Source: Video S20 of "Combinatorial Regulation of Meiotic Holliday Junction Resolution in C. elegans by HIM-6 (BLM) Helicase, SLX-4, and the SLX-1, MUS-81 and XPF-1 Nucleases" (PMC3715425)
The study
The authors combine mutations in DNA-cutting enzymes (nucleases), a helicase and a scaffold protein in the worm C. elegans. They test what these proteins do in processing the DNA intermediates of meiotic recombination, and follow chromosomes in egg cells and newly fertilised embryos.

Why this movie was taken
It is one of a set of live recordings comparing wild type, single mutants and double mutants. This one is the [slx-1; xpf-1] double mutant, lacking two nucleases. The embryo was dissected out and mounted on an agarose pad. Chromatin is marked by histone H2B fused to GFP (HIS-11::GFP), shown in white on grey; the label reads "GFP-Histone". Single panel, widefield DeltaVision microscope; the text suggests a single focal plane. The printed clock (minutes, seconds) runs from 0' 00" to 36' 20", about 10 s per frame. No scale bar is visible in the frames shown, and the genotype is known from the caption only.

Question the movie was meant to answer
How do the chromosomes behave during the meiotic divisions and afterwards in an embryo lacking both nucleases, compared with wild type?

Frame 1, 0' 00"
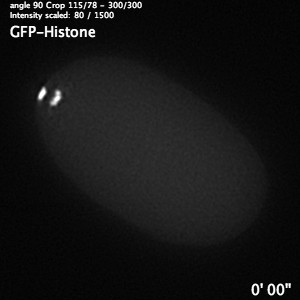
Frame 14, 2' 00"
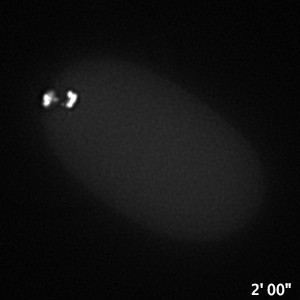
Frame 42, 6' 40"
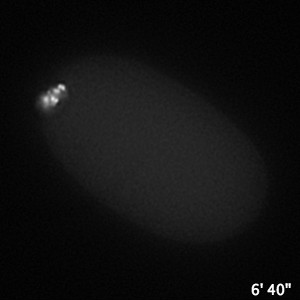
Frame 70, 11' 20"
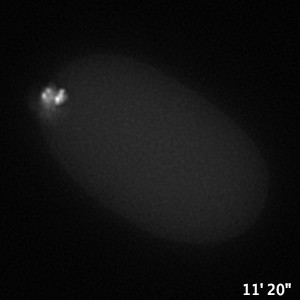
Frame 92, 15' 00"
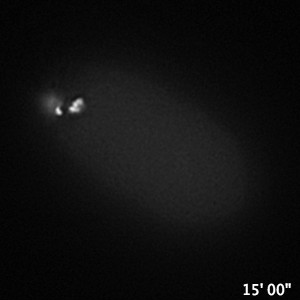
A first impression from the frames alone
Homolog sets trail chromatin in the gap, show a bridge-like strand, then draw back together. Seen: the cortical set has an inward spur at 0'50". Faint chromatin lies in the gap at 2'00". At 2'50" a curved strand spans it while the inner set breaks into separate bodies, and by 4'00" those bodies lie beside the cortical set. Established: unresolved joint molecules can link homologs at anaphase I, and XPF-1 and SLX-1 are nucleases that act on such structures. Inference: elastic tethers may stretch in anaphase and pull the retained set back when spindle force falls. The order of trailing, strand and then recoil is more informative than the strand alone. Overlap in depth, or normal loosening of chromosomes near the cortex, could mimic part of it.

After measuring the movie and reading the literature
Chromosome sets part, then fall back together
In one worm egg lacking two DNA-cutting enzymes, the two chromosome sets of the first meiotic division move about 4.8 micrometres apart with bits of DNA in the gap, then within about a minute fall back to roughly half that distance and stay in contact; leftover DNA links are the likely reason, but what pulls the sets back was not tested.

The deciding tests could not be run: no spo-11 live movie, no z-stacks, no tubulin or membrane marker, no strand cutting, and no second slx-1; xpf-1 embryo. Cause is therefore inferred.

At anaphase I, one homolog set of the worm egg goes to the first polar body and the other stays. The double mutant lacks two nucleases expected to cut recombination links between them. The first reader saw trailing chromatin, a strand, then a return.

The observation holds in this embryo. The sets move from 2.9 to 4.8 µm apart (scale estimated), fall to 2.7 µm in 70-80 s and remain in contact (a check agrees). Before the return two bodies sit in the gap at 3.1 and 1.8 times cytoplasm; one persists through frame 19. The link is continuous only while the sets close: the weakest gap point is 0.78 times cytoplasm at frame 14 and 2.5-2.9 at frames 18-19. Earlier, the gap is no brighter at its weakest point than in controls. So the order is trailing bodies, then return with strand. Sharp frames agree.

Lasting return occurs in 2 of 3 double-mutant embryos and 0 of 3 controls. S21 (mus-81; him-6) shows beads between the sets and then contact, though defocus makes the size of its drop unreliable. S19 (mus-81; xpf-1) only drifts, 4.3 to about 3 µm, against expectation, since it has the most linked pairs. The xpf-1 mutant never returns; slx-1 dips to about 4.3 µm and recovers. Wild type has one frame near 3.2 µm and a body in the gap, then re-separates beyond 5 µm. A brief approach or gap body is not diagnostic; lasting contact is what differs here.

The paper already gives most of the biology: bridges, one set dragging the other, and a polar body that stays close, in at least five embryos per genotype, with bridged homologs at diakinesis. It says chromosomes did not readily separate; here they first reach a control-like distance. Figure 6B samples only the end; I found no separation curve in the passages read. Later C. elegans work reports anaphase I bridges and tethered polar bodies. Elastic anaphase tethers are known in crane flies, read as abstracts. Only the time course is left as new.

Best reading: persistent links hold the homologs (about 75%). Elastic pull-back is possible (about 35%) but untested, since spindle relaxation or failed extrusion could bring linked sets together.

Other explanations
1. Normal relaxation as the anaphase spindle disassembles and the set loosens (about 30% as main cause). For: wild type goes from about 4.8 µm (frame 23) to peaks 17 px (about 3.2 µm) apart at frame 36, with a body in the gap at 2.6-4.9x cytoplasm in frames 38-44; slx-1 dips about 1 µm. Against: wild type is back to 4.5 µm by frame 39 and later exceeds 5.5, S20 is not; xpf-1 shows no approach.
2. Failed polar body extrusion or cortical movement pushing the sets together (about 25%, perhaps downstream of links). For: the return falls at polar-body time. Against: gap chromatin precedes it. No membrane marker, so not excluded.
3. Depth overlap or focus change mimicking contact (about 10% for S20, more for S21). For: one plane, blurred frames. Against: in S20 sharp frames give a smooth curve and contact lasts minutes.
4. Unlinked lagging univalents (about 20% for the trailing bodies). For: 13.3% univalent pairs in this genotype. Against: they would not bring the whole set back.
Percentages overlap since these can act together.

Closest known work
Nearest opened paper: the source, PMC3715425 (passages, Figs 3 and 6): same movie, links, dragging and end state. Left as new: only the time course, outward to a control-like distance and then back, clear in 1 slx-1; xpf-1 embryo and likely in 1 mus-81; him-6 embryo.
PMC7508374 (opened passages): C. elegans oocytes with excess crossovers; live anaphase I bridges in 8/14, 5/8 persisting, some tethering the first polar body to meiosis II. Same tether idea, different cause; no recoil found in the passages.
PMC6007928 (opened passages): live slx-4 oocytes, linkages in meiosis I 9/14, meiosis II 4/14; lem-3; slx-4 19/19 in meiosis II. Same defect class; recoil not mentioned in the passages.
PMC3715453 (opened passages): mus-81; xpf-1 break-dependent bridges at diakinesis; no live anaphase found.
PMC8218814, PMC7405647, PMC10435969 (abstracts only): elastic tethers between separating chromosomes in crane-fly spermatocytes, with backward movement after phosphatase inhibition. Same mechanical idea, other animal, normal tethers.
PMC3715419 (abstract only): companion nuclease study.

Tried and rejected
Two-cluster tracking failed in wild type frames 25-38 (cortical set defocused) and slx-1 from frame 19 (inner set split); those dips (to 1.2-1.4 and about 2 µm) were not taken as recoil, and peak positions read by hand were used instead. The same failure may inflate the S21 drop. The contact threshold was noisy with focus and not used alone. A strand fully formed before the return was rejected (0.78x cytoplasm at frame 14). Ringing was rejected for the bodies of frames 14-19, which persist, but could add to the frame 7 spur. The xpf-1 gap band reaches 1.54x cytoplasm at its brightest point, so faint gap signal alone is not diagnostic. Searches for anaphase recoil with DNA links in C. elegans found no match.

